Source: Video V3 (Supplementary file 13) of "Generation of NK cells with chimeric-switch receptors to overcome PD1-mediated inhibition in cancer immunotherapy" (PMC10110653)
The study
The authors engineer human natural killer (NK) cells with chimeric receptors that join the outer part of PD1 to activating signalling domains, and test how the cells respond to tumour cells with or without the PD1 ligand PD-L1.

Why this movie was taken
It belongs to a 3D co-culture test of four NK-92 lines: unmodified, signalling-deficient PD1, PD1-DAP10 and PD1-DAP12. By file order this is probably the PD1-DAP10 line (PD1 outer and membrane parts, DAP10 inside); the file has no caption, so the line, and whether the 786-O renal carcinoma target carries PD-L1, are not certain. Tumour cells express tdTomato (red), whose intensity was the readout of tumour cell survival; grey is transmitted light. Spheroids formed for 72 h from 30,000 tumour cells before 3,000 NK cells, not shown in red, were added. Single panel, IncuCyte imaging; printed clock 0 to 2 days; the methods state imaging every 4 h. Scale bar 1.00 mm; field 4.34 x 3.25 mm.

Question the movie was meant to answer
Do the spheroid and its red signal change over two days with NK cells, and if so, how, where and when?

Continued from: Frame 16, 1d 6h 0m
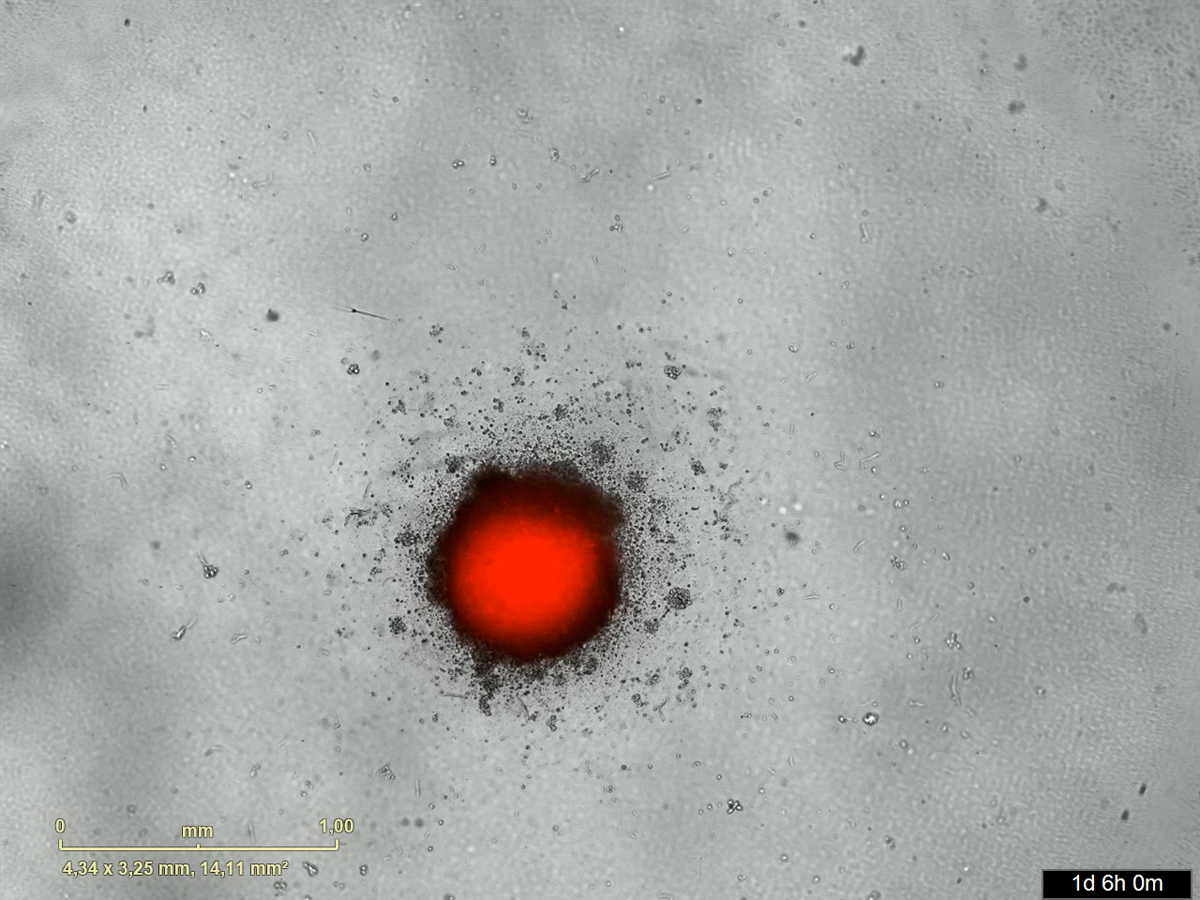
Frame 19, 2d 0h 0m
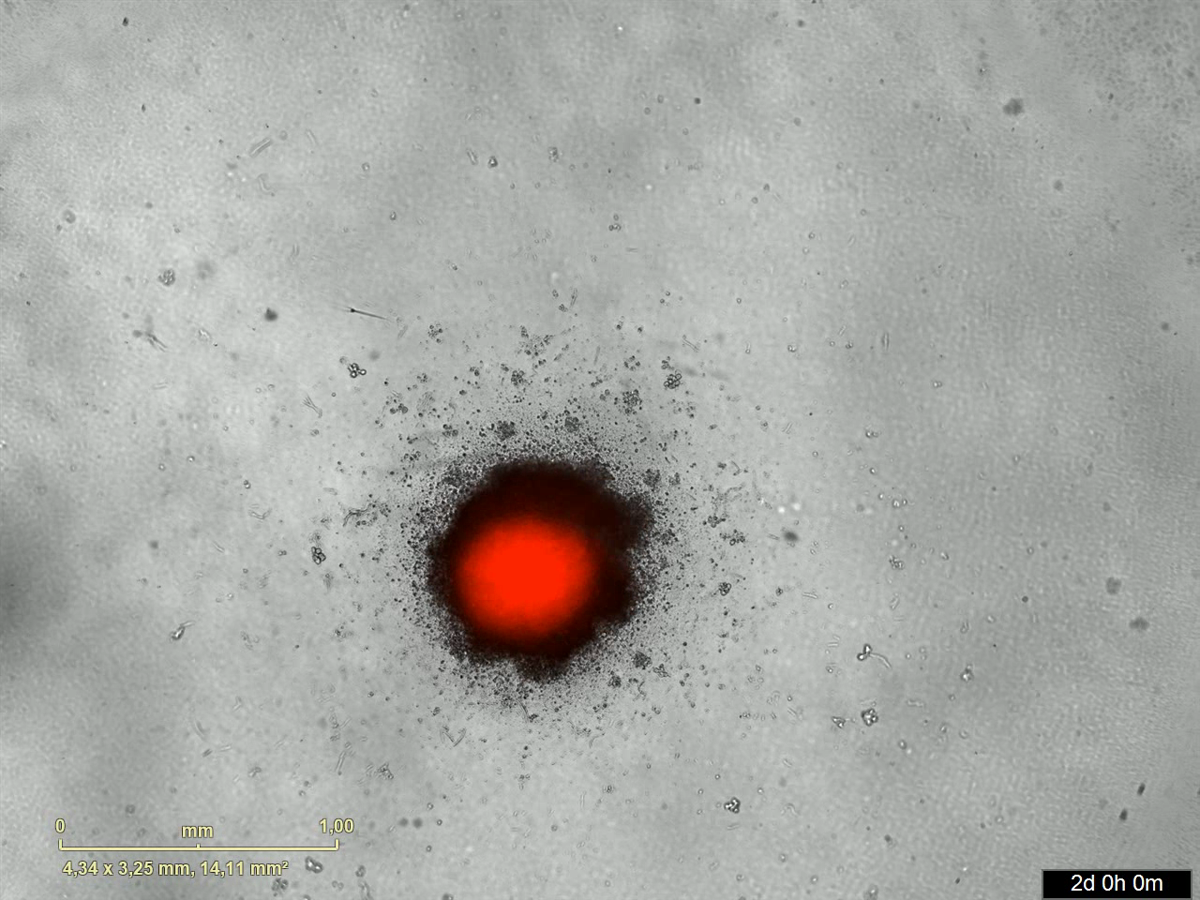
The tumour keeps losing living cells inward, while its dark coat grows outward as NK aggregates join it. Over 18 h the bright tdTomato core has narrowed gradually to about 0.45 mm, roughly half its starting projected area. Its border has retreated on all sides, by about 30 to 35 µm where NK cells crowded first and about 20 µm elsewhere. That modest bias still favours contact-dependent killing, although dark overlying cells could hide some tdTomato. The dim shell looks far more lopsided than this because the coat has grown unevenly: along the adjoining flank most of its widening is about 60 µm of new dark material outside the old outline, not deeper tumour loss.

The outer outline has expanded to about 0.8 mm and become lobed. The rounded clump that had moved outward was gone within six hours, as a lobe appeared on the nearby rim; it probably returned and attached, so its retreat was temporary. Other nearby clumps also vanished as the rim thickened. NK proliferation and loosening tumour remains may add bulk.

After two days the attack looks substantial but incomplete: a saturated core persists, probably holding living tumour cells that NK cells have not yet reached. By itself, this movie cannot show how much killing depends on the chimeric receptor.

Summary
NK-92 cells have to reach a packed renal carcinoma spheroid, form killing synapses at its surface, then kill or crawl inward. The tumour cells start as an intact, tdTomato-filled mass about 0.65 mm across. In the first 2 h the NK cells gather around it, mostly by rolling in from the outer field, and stick largely to one another, forming dense aggregates. By 4 h some aggregates press on the rim, and by 12 h a dark, ragged coat has replaced the distinct clumps there while the tumour, after swelling by a few per cent, is back near its starting size. From about 18 h the tumour visibly loses tdTomato from the outside inward, first and deepest where NK clumps were most crowded. The bright core, about 0.62 mm at the start, narrows to 0.54 mm at 24 h, 0.5 mm at 30 h and 0.45 mm at 48 h, while the dark mass around it grows to about 0.8 mm. Perforin- and granzyme-mediated killing probably drives the loss, though neither synapses nor cell death is directly visible.

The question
Yes, the spheroid and its signal change. The bright tdTomato area falls by roughly half over two days and the total displayed signal by about 40%. The 2 h frame shows no loss and the 12 h frame at most a softened edge and a small dip that companion wells share. By 1d 3h a dim shell is clear, deepest on the NK-crowded side; by 2d 0h it surrounds the core, lopsided partly because the coat has grown unevenly. How, when and where are therefore fairly clear for the signal, but the cause is less so: overlying NK cells may mask tdTomato, and saturation may hide losses in the core. The companion movies help. All three also contain NK cells that clump and settle round the spheroid, yet by 48 h two have lost only about 11 to 15% of their signal and keep defined rims with no thick dark shell, while the third has lost about a third, with a similar shell. By file order the first two are probably the unmodified and signalling-deficient lines and the third PD1-DAP12. NK presence, clumping or bleaching alone therefore does not explain the deep loss, which fits a role for the signalling receptors. With one well per line, uncertain identities and no tumour-only control, this remains suggestive.

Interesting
1. NK cells aggregate before engaging the tumour, and clear tdTomato loss comes some 12 h or more after first contact. Self-adhesion may delay killing, or may prime it: in IL-2 cultures, contact between NK cells in clusters enhances their activation (PMC5225448). The companion wells with little tumour loss also form aggregates, so clumping alone does not predict attack. The order is clear, any causal link speculative. Blocking LFA-1 or dispersing clumps could test it, with care because LFA-1 also supports killing synapses.

2. The tumour loses signal deepest where NK cells crowded early, suggesting that local NK density sets how far killing penetrates. The probable PD1-DAP12 well repeats this bias on its own NK-crowded side. I am moderately confident, because masking could contribute and later loss spreads to all sides. Labelled NK cells, a caspase or membrane-integrity dye, and confocal or light-sheet sections would separate death from shadow.

3. The dark coat expands while the bright core shrinks, and this happens strongly only in the two wells with deep tdTomato loss. Joining aggregates are visible around the rim, but NK division, retained corpses or loosening tumour cells may add bulk. The expansion is certain, its composition unknown. Division-tracking dye in NK cells and sectioning with NK and death markers would resolve it, and show whether the core shelters living tumour cells.

